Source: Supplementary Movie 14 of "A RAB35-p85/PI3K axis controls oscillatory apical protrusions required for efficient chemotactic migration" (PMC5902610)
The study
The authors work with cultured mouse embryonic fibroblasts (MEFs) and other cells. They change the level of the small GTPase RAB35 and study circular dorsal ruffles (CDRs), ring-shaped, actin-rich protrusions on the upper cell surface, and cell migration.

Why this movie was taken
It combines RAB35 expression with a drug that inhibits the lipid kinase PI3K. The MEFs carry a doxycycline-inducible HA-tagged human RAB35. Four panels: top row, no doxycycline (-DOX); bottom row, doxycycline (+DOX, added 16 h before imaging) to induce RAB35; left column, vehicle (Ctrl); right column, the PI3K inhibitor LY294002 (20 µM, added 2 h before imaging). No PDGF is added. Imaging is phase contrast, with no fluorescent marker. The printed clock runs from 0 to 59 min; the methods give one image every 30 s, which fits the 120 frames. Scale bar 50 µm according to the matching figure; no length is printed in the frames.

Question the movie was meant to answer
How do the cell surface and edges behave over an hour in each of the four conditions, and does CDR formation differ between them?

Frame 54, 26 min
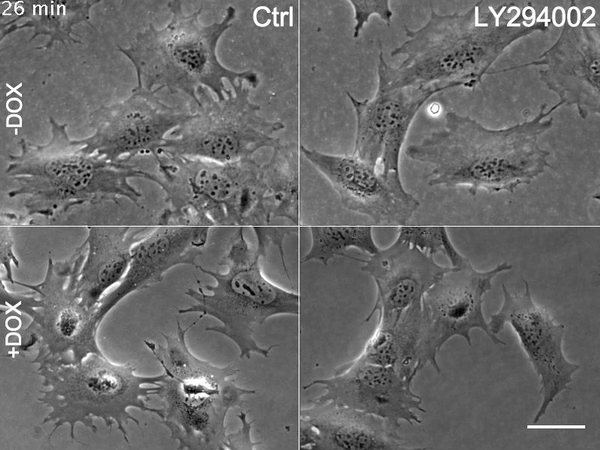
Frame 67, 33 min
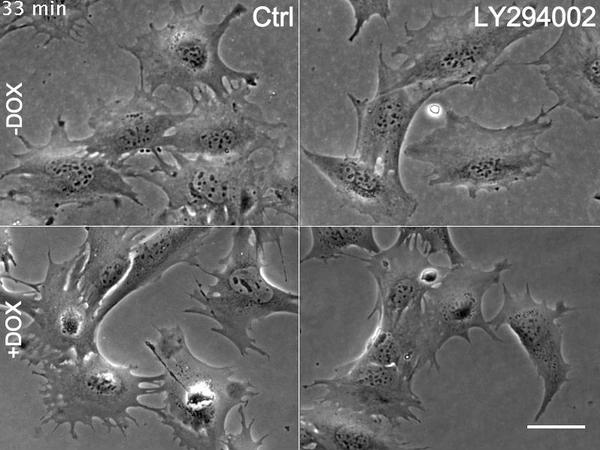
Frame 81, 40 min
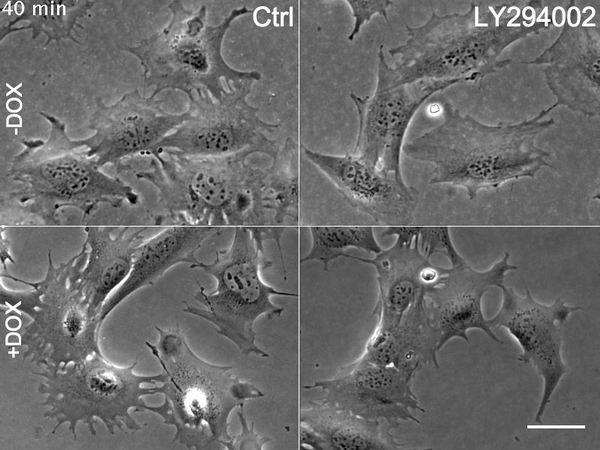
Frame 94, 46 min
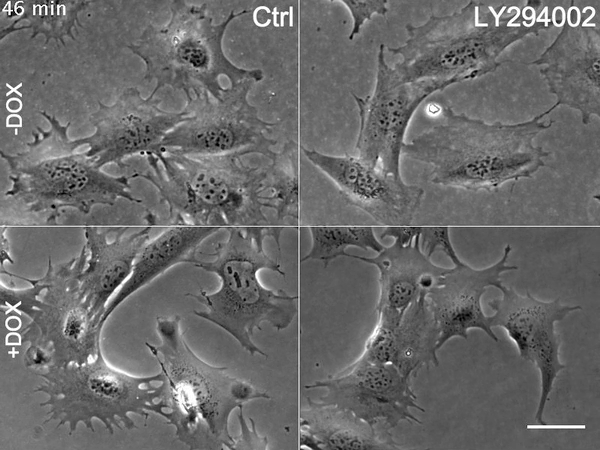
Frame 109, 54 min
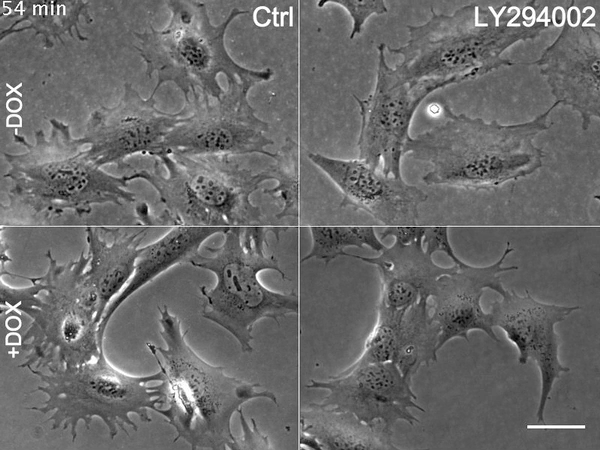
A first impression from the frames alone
A bright-rimmed round body rises, persists, collapses and re-forms smaller at one cell–cell contact despite PI3K inhibition. Frames: a faint patch at about frame 58 becomes a dark body with a bright rim by frame 62. It persists to about frame 82, is largely gone by 86, re-forms smaller at the same place by 89–92, and is gone by 99. Nothing like it is seen in the uninduced inhibited panel. Its first life is longer than that of most rings in the uninhibited induced cells. Inference: it could be a dorsal ruffle that lifts but cannot seal or resolve without PIP3 turnover, which would place PI3K at closure as well as initiation. A recurrent bleb or a large vacuole at a weak point of the cortex would look similar.

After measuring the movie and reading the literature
One dorsal ruffle forms twice despite PI3K inhibition
In one RAB35-expressing fibroblast group treated with a PI3K inhibitor, one compact surface body that looks like a dorsal ruffle rose at a cell-cell contact, lasted about 13 minutes, sank and rose again; it is the longest-lived of ten such bodies measured, but only just.

What could not be tested comes first. No movie repeats RAB35 with LY294002, and nothing here marks actin, membrane, fluid uptake or PIP3. Whether the body was a sealed or open ruffle, and whether the drug changed its behaviour, are untested.

Circular dorsal ruffles (CDRs) are actin-rich rings that contract on the upper cell surface. RAB35 triggers them in these fibroblasts, and the paper says that LY294002 abrogates them. In the one induced, inhibited field, one body does form. A grey patch beside a cell-cell contact condenses to a dark spot by frame 60, gains a bright rim and a restless bright centre, collapses at frames 84-86, rises again smaller and is gone by 99. The collapse is incomplete, so this is close to one 22-minute episode with two rises.

A residual CDR is the best reading. Uninhibited RAB35 cells in the same movie make bodies with the same sequence, and one of them is a near match, including the restless bright centre. A bleb is less likely, because the body draws inward from a dark patch over minutes, but without an actin marker it is not excluded.

Is it stalled? The evidence is weak. Against four controls picked by hand it looked extreme: 21 strongly bright frames against 1 to 6. Measured by how far the bright rim encloses the body, it lasts 26 frames against 8 to 21 in nine uninhibited bodies from Movies 14 and 15, with a median of 11. It is the longest of ten, but only by five frames, and one in ten would be so by chance. An uninhibited Movie 15 ruffle also matches its total detected life (24 against 25 frames) and is followed by another at nearly the same site. The longest control lies beside a printed letter and a bright gap, which may lengthen its measured rim.

The paper partly covers the event. Fig. 8a plots several induced, inhibited cells with one CDR per hour and one with two, and Fig. 3d reports recurrence at one place about every 20 minutes without drug; the interval here is about 16. The time course of a residual ruffle is not described in what I read.

The nearest paper shows macrophage ruffles in LY294002 rounding up and then falling back unsealed. A review says that PDGF ruffling in fibroblasts is eliminated by such inhibitors. Confined or pinned CDRs recur or last longer with no drug. What remains is one time course from a known kind of residual event. Raw LY294002 and p85-null recordings, with a dextran pulse, would show whether residual CDRs last longer or fail to seal.

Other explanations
These divide the CDR reading or replace it.
(1) Ordinary CDR at the long end of the range, no drug effect on closure: about 63% (within the 78%). For: a check range 8-21 frames in controls, a check recurrence; confined CDRs recur and pinned ones live considerably longer without drug (PMC4289068; PMC5481797). Against: LY is longest on all three measures, and by 3.5-fold on (b).
(2) Bleb or herniation at the contact: about 10%. For: round, no visible ring at the start. Against: starts as a dark patch that draws inward over about 2 min; blebs normally expand in seconds (established knowledge). Not excluded without an actin marker.
(3) Cell edge folding back and balling up as overlapping cells part: about 8%. For: contact line beneath; bright slits open beside it at 74-99. Against: stays compact and round.
(4) Vacuole: about 3%; dark and changing, not clear.
(5) Debris: about 1%; grows in place and resolves, unlike the floating sphere at frame 11.

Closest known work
Nearest: PMC8355319 (opened), macrophages in LY294002: ruffles form, reach 'fully spherical morphologies' and collapse without sealing. Same drug and idea; differs in cell type and in having membrane and PIP3 markers.
PMC4179697 (opened), review: inhibitors block cup closure but not ruffling in macrophages and A431 cells; PDGF ruffling in fibroblasts is eliminated.
PMC4289068 (opened): fibroblast CDRs recur at one place, intervals 5-6 min; no inhibitor in passages read.
PMC5481797 (opened): pinned CDRs far outlive normal ones; no inhibitor in passages read.
PMC9264614 (opened): PI3K inhibitor TGX221 blocks CDRs in Hep3B; wortmannin blocks Rab5a-induced CDRs (cited).
PMC5902610 (source): counts residual CDRs.
What is left as new: the time course of one residual body in a RAB35 fibroblast under LY294002.

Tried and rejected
My first claim, that the bright stage lasts 11 min against 1-3 min in controls, was based on four hand-picked controls and one threshold. It was narrowed after nine controls were measured with rim coverage. I also corrected three counts: LY bright stage 21 frames, not 22; body C 10 frames, not 9; B 3 bright frames. 
Automatic excursion detectors and the broader bright-run detector were dominated by cell edges, gaps and granules in Movies 2, 14 and 15, so they cannot give unselected CDR durations; in Movie 16 the detector's long hits were tails and cell edges. Only visually checked bodies are used, and they remain a selection. 
A vesicle left after frame 98 was looked for: only faint streaks and dots, inconclusive. Drift, splicing and debris rejected.

